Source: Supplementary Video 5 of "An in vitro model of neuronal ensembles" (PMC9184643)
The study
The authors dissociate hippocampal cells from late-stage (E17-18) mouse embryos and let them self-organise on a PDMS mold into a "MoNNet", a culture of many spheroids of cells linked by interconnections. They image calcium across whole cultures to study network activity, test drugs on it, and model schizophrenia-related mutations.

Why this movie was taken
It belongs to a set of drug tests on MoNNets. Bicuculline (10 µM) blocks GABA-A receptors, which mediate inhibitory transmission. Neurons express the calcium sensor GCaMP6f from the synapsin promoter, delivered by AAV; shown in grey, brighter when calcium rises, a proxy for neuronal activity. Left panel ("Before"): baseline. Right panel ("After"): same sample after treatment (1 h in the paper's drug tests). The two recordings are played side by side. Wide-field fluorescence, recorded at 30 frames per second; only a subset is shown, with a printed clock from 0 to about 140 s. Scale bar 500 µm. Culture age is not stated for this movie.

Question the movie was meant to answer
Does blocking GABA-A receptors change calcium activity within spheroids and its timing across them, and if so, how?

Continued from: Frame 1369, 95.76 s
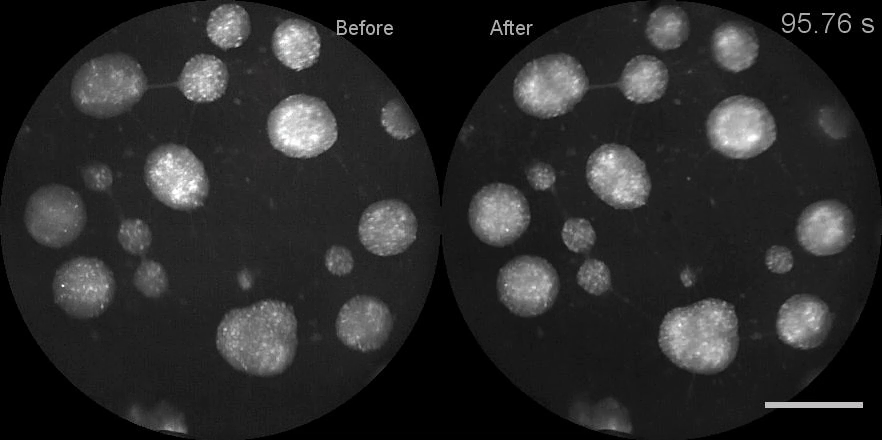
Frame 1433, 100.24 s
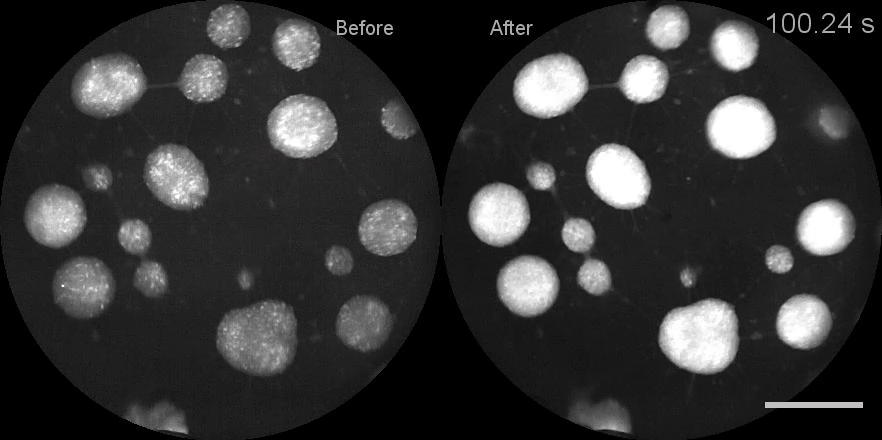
Before the drug, two previously weakly active spheroids fire together: the large upper-left and left-hand ones are still low at 98.8 s, are near their peak at 99.1-99.4 s and well down by 100.2 s. Nearly all their neurons seem recruited, so dense whole-spheroid bursts do not require GABA-A block; recurrent excitation can probably outrun inhibition locally. Their near-simultaneous firing shows that baseline spheroids are not independent, and suggests a direct link or a common input. A spheroid at the lower field edge fired about a second earlier, and the middle chain spheroid climbs over the next second, while the smaller tract partner and the lower-left spheroid respond only weakly. A thick tract therefore does not guarantee a matching burst, probably because inhibition in the receiving spheroid keeps incoming drive below threshold. By 100.2 s most spheroids hold raised calcium at once, so baseline activity has become network-wide, but it was assembled one spheroid at a time over nearly a minute.

The bicuculline-treated network clears calcium by about 98 s and is still quiet at 99.4 s, when the tiny spheroid looks slightly brighter. By 100.2 s every spheroid is lit and the large ones are saturated, about 6 s after the last burst. What the drug changes most is thus how fast a burst spreads, how tightly it is shared and how regularly it returns.

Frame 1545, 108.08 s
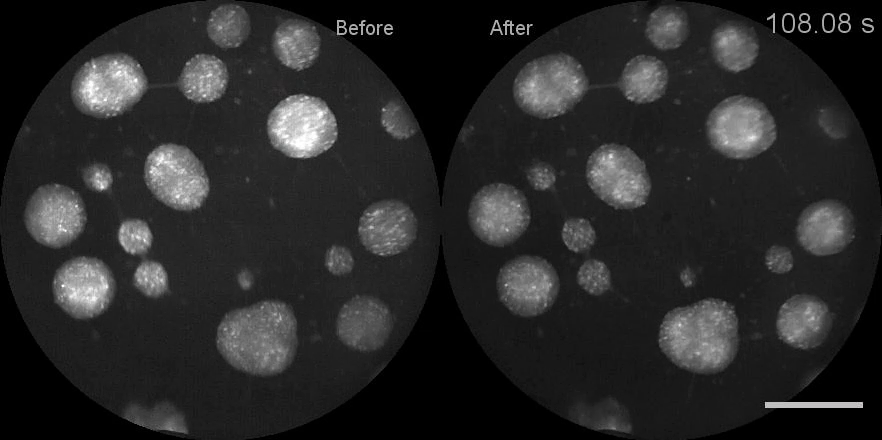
The bicuculline-treated network completes another cycle of about 6 s, and this time its ignition is caught. Calcium is low everywhere by about 103.6 s, and the tiny spheroid alone brightens by 105.3 s, another early lead. By 105.8 s the top, upper-right and right-hand spheroids, the smaller tract partner and the small one beside the right-hand spheroid are rising, while the upper-left, central, left-hand and chain ones stay low. All are lit by 106.7 s and most have largely faded by 108.1 s. The central spheroid follows again, so its recent place among the leaders was not fixed. Fine neurites linking it to the smaller tract partner show near the peak, a plausible route for its recruitment.

Before the drug, activity settles on the upper and left side. The large upper-left and left-hand spheroids fire together twice more, at 101.1 and 103.6 s, each time with the lower-left one, so a synchronous partnership exists even with inhibition intact. The lower-left spheroid also fires between these events, every 1-2 s, so the coupling is partial. The large upper-right spheroid holds calcium high, the chain ones gain, and the top spheroids and lower-right cluster sink. Elsewhere the plateaus look like staggered firing in many cells, with inhibition probably keeping most spheroids from locking together.

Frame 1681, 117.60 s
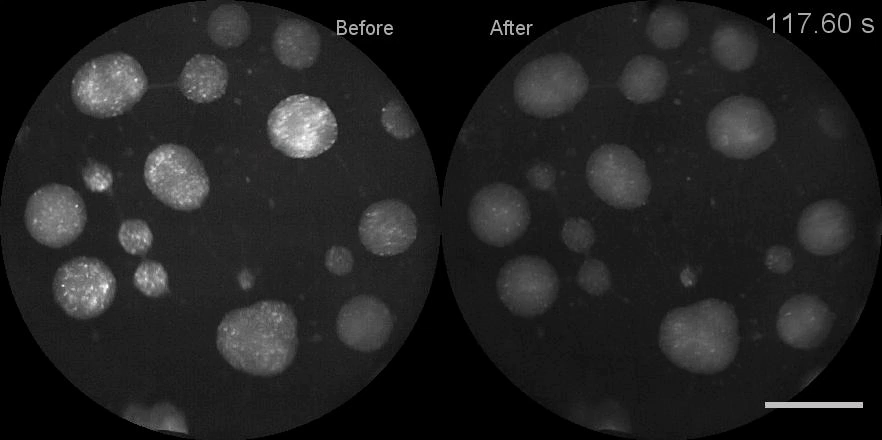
The bicuculline-treated network completes another burst, and the tiny spheroid again recovers before the rest. It is already brighter than its neighbours at 111.7 s, every spheroid is lit by 112.6 s, and calcium is low by about 116 s. By 117.0 s the tiny spheroid alone is rising, and it stays raised at 117.6 s while all the others stay low. This lead of more than half a second is far too long for simple conduction to the large bottom spheroid. If the tiny spheroid helps trigger bursts, its input must build up in neighbours that are still recovering. Otherwise its few neurons may simply escape post-burst depression sooner.

Before the drug, calcium sinks slowly in the top spheroids and both partners on the thick tract. The large upper-right spheroid no longer holds steady: its calcium swings up and down about every 2-3 s, peaking near 109.8, 112.6, 114.8 and 117.6 s on a falling plateau, and the lower-left one pulses about every two seconds. Many neurons in each spheroid therefore fire and pause together, but the two rhythms match only occasionally. Between its pulses the lower-left spheroid loses its diffuse glow, leaving scattered bright neurons, as expected if broad recruitment gives way to sparse firing. Again there is no shared burst.

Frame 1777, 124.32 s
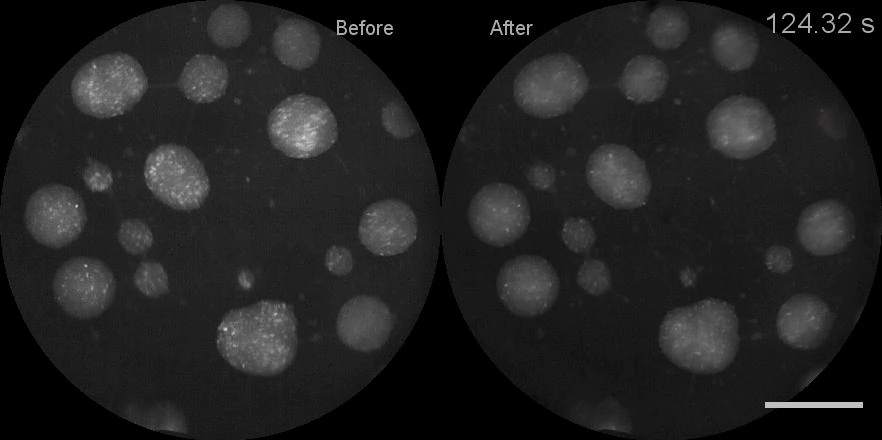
The bicuculline-treated network turns the tiny spheroid's early activity into a full burst: every spheroid is lit by 118.7 s, at least about a second after the tiny one began to rise. The order fits a trigger or simply an early responder, so cause remains open. The lower-left spheroid is still climbing at 118.7 s, consistent with late recruitment on that side. This burst has two phases: calcium dips across the network near 119.3-119.6 s, then every spheroid rises again and stays high to about 121.0 s. Firing probably faltered and was re-ignited by spheroids that were still active, a reverberation that makes the burst about twice as long as usual. Calcium then falls in large and small spheroids together and is low at 124.3 s with no new lead yet.

Before the drug, the long active episode is ending. The chain, lower-left and left-hand spheroids fall almost to their resting level, the large upper-right one pulses once more near 120.7 s and then sinks, and the upper-left and central ones decline. Near 123 s the large bottom spheroid shows a few bright cells in its upper right lobe and left side, but this flicker adds little to its total calcium. The near-common decline suggests that the network shares a slow fatigue or loss of drive even when its spheroids fire out of step.

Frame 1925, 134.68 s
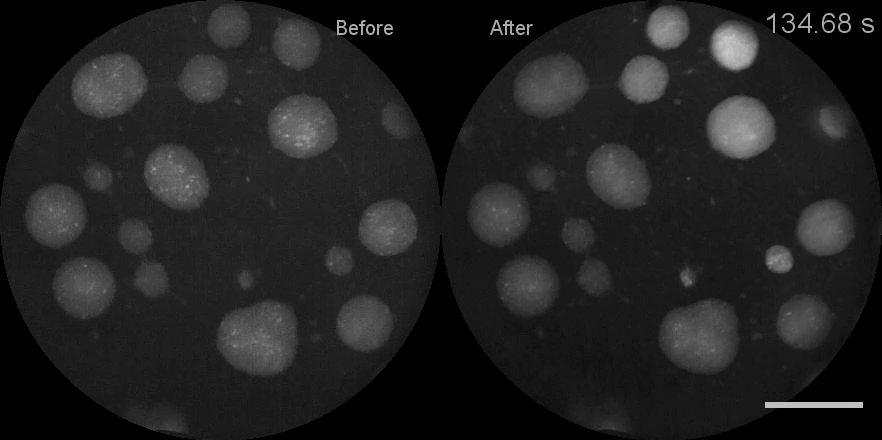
The bicuculline-treated network completes another burst and is igniting the next. The first burst spreads from the upper right and right side from about 126 s, reaches the central, left-hand and bottom spheroids 0.5-0.6 s later, dips everywhere near 127.7 s and re-ignites before ending near 129.3 s. Two long bursts in a row thus have the same two-phase form, which supports reverberation between spheroids. Calcium is low everywhere by about 132.4 s. The tiny spheroid then brightens alone from about 133 s. By 134.7 s the top, upper-right and field-edge spheroids, the smaller tract partner and the small one beside the right-hand spheroid are strongly lit, and the right-hand one is just rising. The large bottom spheroid, the tiny one's nearest large neighbour, stays low with the central, left-hand and chain ones. If the tiny spheroid is a trigger, its drive must therefore bypass that neighbour, so an early response to shared or unseen input looks at least as likely.

Before the drug, the episode has run down. The chain and lower-left spheroids are back at rest by about 127 s, and the bottom, upper-left, central and upper-right ones keep losing calcium, leaving scattered bright neurons. The lower-right spheroid stays flat. Only the tiny spheroid keeps showing brief events, so its readiness to fire outlasts the wider activity.

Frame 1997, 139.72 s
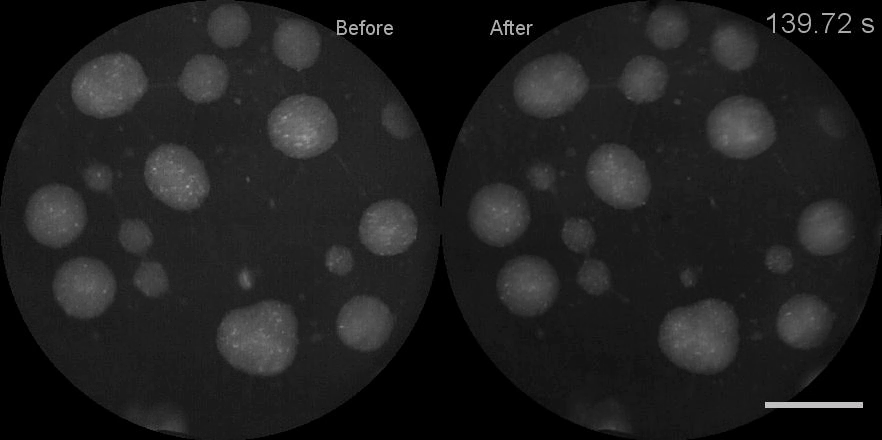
The bicuculline-treated network turns the partial ignition into a full burst: the upper-left, central, left-hand, chain and bottom spheroids, all low before, are lit by 135.5 s. Early and late recruits then lose calcium together from about 136 s, again a shared end after a staggered start; most of the drop is over by 137.2 s, and no new lead appears by 139.7 s.

Before the drug, the tiny spheroid brightens from about 138.6 s while its large bottom neighbour and the other spheroids stay flat and low, so its ready firing does not depend on bicuculline.

Across the movie, baseline activity moves through the network slowly, spheroid by spheroid, over about a minute and then dies away; bicuculline replaces this with fast bursts shared by the whole network, consistent with lost inhibition. In other work, bicuculline also blocked two types of cloned SK potassium channel (cited in PMC4781831), so I should temper my reliance on calcium-activated potassium currents for ending bursts; vesicle depletion may matter more.

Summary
These spheroids hold recurrently excited hippocampal neurons, some joined by visible neurite tracts. GABA-A inhibition probably limits how many fire together and how fast firing spreads. Before bicuculline, the end of one active episode fades by about 30 s, and a second builds slowly: the lower-right cluster steps up from 44.5 to 51 s, the top and right-edge spheroids at 83-85 s, the lower-left near 87 s, the central one at 91 s, and the large upper-left and left-hand ones together near 99 s. By 100 s about 15 of 18 spheroids hold raised calcium, and by about 125 s nearly all are quiet again. Single spheroids burst densely, and the upper-left and left-hand pair fires together three times, but no fast burst is shared by all.

After bicuculline, the network fires 22 network-wide bursts in 140 s, usually about 6 s apart, with onsets 5.6 to 8.3 s apart. It also has one failed wave at 50.4 s, completed near 52 s. Recruitment usually takes 0.3-0.7 s, and just over 1 s near 58 s. It often starts at the upper right or right edge (31.9, 38.4, 58.5, 105.8, 134.7 s), but the route varies. Ends are tighter than starts: early and late recruits usually lose calcium within about 0.1-0.2 s of each other. Most bursts last one to two seconds; those near 24, 58, 118 and 126 s last longer, and the last two dip and re-ignite. Vesicle depletion and slow potassium currents probably end bursts, and recovery from them probably sets the pauses.

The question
Yes, calcium activity changes both within and across spheroids. Within them, sparse or staggered firing gives way to dense recruitment followed by quiet (0, 100.24 s against 68.32, 139.72 s). Across them, activity that needed about a minute to pass through the network becomes recurrent bursts shared in well under a second in most cycles; the mean correlation between spheroids rises from 0.44 to 0.95. 31.92 s shows that this is spread, not perfect simultaneity. Dense bursts and wide activity also occur at baseline, so the main change is in speed, synchrony and regularity. In the paper's control recording for the drug tests, another culture, spheroids stay out of step before and after (mean correlation 0.06 and 0.04), so handling and time alone are unlikely to create such bursts. Other hippocampal cultures also fire synchronous rhythmic bursts in bicuculline, roughly every 10-12 s (PMC12347522).

The movie answers the question clearly for this culture. It answers only partly for mechanism: there is no washout, what the control received is not stated here, bicuculline can also block SK channels, and saturation hides true burst size.

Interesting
First, the network seems to time recovery from burst end. Longer bursts precede longer onset intervals, while the quiet gap stays between 4.1 and 5.3 s. The gap is also somewhat long after three of the four longest bursts, so recovery may not be wholly independent of burst length. Moderately sure; unsaturated recordings and optogenetic bursts of set length would test it.

Second, spheroids start a burst at different times but stop together, except near 65 s, when the lower-right group outlasts the rest by about 0.3 s. This suggests that firing is sustained by exchange between spheroids, so it fails as a whole rather than by local exhaustion. Fairly sure of the timing; cutting single tracts would test the cause.

Third, the tiny spheroid's early firing develops during the recording. Before 52 s it shows at most a faint rise; from 58 s it precedes all 13 later full bursts, by about 0.3-0.9 s at first and 1.3-1.5 s in the last two. It could be a trigger or a low-threshold responder, and it also fires alone at baseline (28.8, 38.9 s). The lead is fairly certain, its cause is not; silencing or ablating it should delay bursts only if it is a trigger.

Fourth, the wave at 50.4 s stalls, then the silent spheroids fire before the usual upper-right leader is fully active again. Coupling may depend on recovery state. Fairly sure of the event, less of the cause; stimulating one spheroid at varied delays would map the threshold.

